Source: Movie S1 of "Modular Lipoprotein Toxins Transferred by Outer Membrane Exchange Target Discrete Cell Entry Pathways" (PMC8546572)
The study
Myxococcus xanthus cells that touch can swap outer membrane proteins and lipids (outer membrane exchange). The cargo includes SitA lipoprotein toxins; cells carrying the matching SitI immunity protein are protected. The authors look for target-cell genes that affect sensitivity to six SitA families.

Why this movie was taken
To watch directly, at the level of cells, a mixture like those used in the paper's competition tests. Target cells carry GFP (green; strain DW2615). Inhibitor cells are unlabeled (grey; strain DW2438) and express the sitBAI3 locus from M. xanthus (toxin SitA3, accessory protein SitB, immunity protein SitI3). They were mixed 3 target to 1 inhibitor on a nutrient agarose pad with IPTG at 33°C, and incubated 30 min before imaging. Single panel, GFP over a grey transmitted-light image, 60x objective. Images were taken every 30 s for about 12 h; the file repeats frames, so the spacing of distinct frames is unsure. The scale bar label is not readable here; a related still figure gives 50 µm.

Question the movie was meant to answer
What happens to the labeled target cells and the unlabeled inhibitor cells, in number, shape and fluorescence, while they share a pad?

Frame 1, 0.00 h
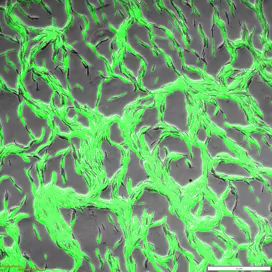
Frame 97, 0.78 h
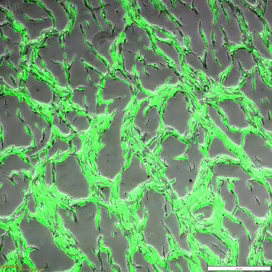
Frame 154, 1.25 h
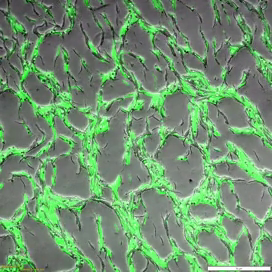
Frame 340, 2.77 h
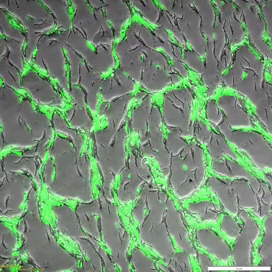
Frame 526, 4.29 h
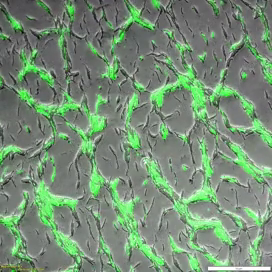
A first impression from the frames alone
Targets stop moving within about an hour, nearly together across the field, hours before most GFP is lost. Seen: almost all isolated target bodies move until about 0.55 h. More than half stay in place over 1.5 min by about 1.5 h, while most unlabelled rods keep moving. Targets in places with very different numbers of visible unlabelled neighbours slow in the same short window. Known: in other work SitA3 ends in a tRNase, and SitA can be passed on between targets. Inference: motility may be an early, sensitive readout of poisoning. The near-synchrony would need dense earlier contact during the 30 min preincubation, fast relay, or a shared clock such as IPTG induction. Imaging light acting mainly on GFP cells is a competing cause.

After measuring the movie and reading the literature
Poisoned Myxococcus cells halt within about an hour
In one field of view the green target bacteria went from mostly moving (about 9 of 10 isolated objects not in place) to mostly in place (about 7 of 10) between roughly 0.6 and 1.6 h of imaging, while most unlabelled attackers kept moving; the halt came together with loss of nearly half the green area, and no control movie exists to show that the toxin caused it.

First, what cannot be tested. There is one movie, one field and no protected, traA-deficient, uninduced or low-light target. The cause of the arrest is therefore inference.

What is seen. Green targets stop. Isolated green objects that stayed in place over 88 s rose from 28 of 313 observations before 0.54 h to 209 of 305 at 1.42-1.62 h and 309 of 405 at 1.71-1.96 h, against a null of at most 2%. Every tile shows it, 16 of 16 and 36 of 36, and the grey channel agrees. Focus, drift and repeated frames do not explain it. Most unlabelled rods keep moving, but against a clean contrast they have a transient rise in static share, 18-21% to 33%, in the same window.

What had to be narrowed. Regions are in step: half-times average 1.00 h with SD 4.5 min over 16 tiles. Cells are not: within a tile the change takes about 25 min, and 25 traced targets stopped between 0.79 and 1.54 h (5-95%). Stop time shows no consistent link to visible unlabelled neighbours in tiles or objects, but inhibitors inside bright streams are hidden and contact history was not measured. Nor does arrest stand alone hours before the rest. Green area and summed green fall by about 45% between 0.55 and 1.5 h and alignment in green areas begins to fail by 0.7 h. A slow stage and a second fall after about 5 h follow. Whether the first loss is rounding, lysis or a display effect is open.

Likely reason. Target and inhibitor are near-isogenic apart from GFP and the induced sitBAI3 locus. SitA3 rounds and lyses such targets and is a tRNase. Plate competitions show death of the same target with sitBAI3 and survival with the parent. I put poisoning at 0.8 and light damage to GFP cells at 0.1. Shared mixing and induction on the pad, transfer within minutes and relay, shown for SitA1, could each set the timing; the movie cannot separate them.

Known or new. The paper offers the movie as proof of killing and shows 0 and 12 h stills; its related figures give endpoints. The nearest paper, PMC5562445, gives rounding and lysis at 24 h. I found no time course of single-cell arrest, but poisoned cells that stop moving are expected. It is a timing detail of a known effect.

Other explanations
1) Light damage to GFP-bearing cells. For: GFP is confounded with susceptibility; arrest follows about 0.6 h of imaging; a field-wide dose predicts regions in step. Against: most unlabelled rods move under the same light (163/710 static at 1.7-2.0 h); plate competition without time-lapse light kills these targets and spares them with parent, but that is death, not arrest. 0.1.
2) Pad, oxygen or drying effect on all cells. For: static unlabelled rods rise from 37/207 to 117/352 in the same window. Against: they fall back to 163/710 while green stays at 309/405. 0.04 as main cause; may contribute.
3) Display, focus or drift. For: saturated overlay. Against: grey channel agrees; drift and focus stable. 0.02.
4) Jamming in compact streams. For: streams contract. Against: the counted objects are isolated ones. 0.04.
5) Contact-timed asynchronous arrest, as part of the toxin explanation. For: individual stop times spread over tens of minutes; reproducible local differences (rho 0.69). Against: no link to visible neighbours. Not excluded.

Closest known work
Nearest opened: PMC5562445 (Vassallo 2017 eLife; keyword passages). Same: SitA3 blocks swarming of delta-sitBAI3, causes rounding and lysis at 24 h, is a tRNase; serial transfer shown for SitA1. Different: no single-cell arrest on a scale of minutes found. Others opened by passages: PMC10433427 (review; swarm inhibition by poisoning, one inhibitor can infect >1000); PMC3721248 (OM transfer in minutes, non-toxic cargo); PMC12045341 (serial OM particle transfer; OME requires motility); PMC5801462 (T6SS-poisoned cells round up, stills); PMC8460266 (predator pauses, not target); PMC6880969 (SitA killing at population scale). PMC6900543 could not be opened. Left as new: only the time course of arrest in this one field, and that it accompanies the first green-area loss. Other searches showed titles and openings only.

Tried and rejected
'Nearly together' for single cells: narrowed; stop times of 25 traced objects span 0.79-1.54 h (5-95%). 'Arrest precedes other changes': not supported; green area and alignment change in the same window or slightly earlier. Focus, drift, repeated frames: rejected. Neighbour density as timer: no consistent relation, weak test. Bleaching steadily from t=0: not favoured since green is flat to about 0.6 h, but saturation could hide early bleaching. Seven-minute pixel persistence: uninformative in saturated streams. Contact histories of single cells: not possible at this resolution and 88 s between kept frames.

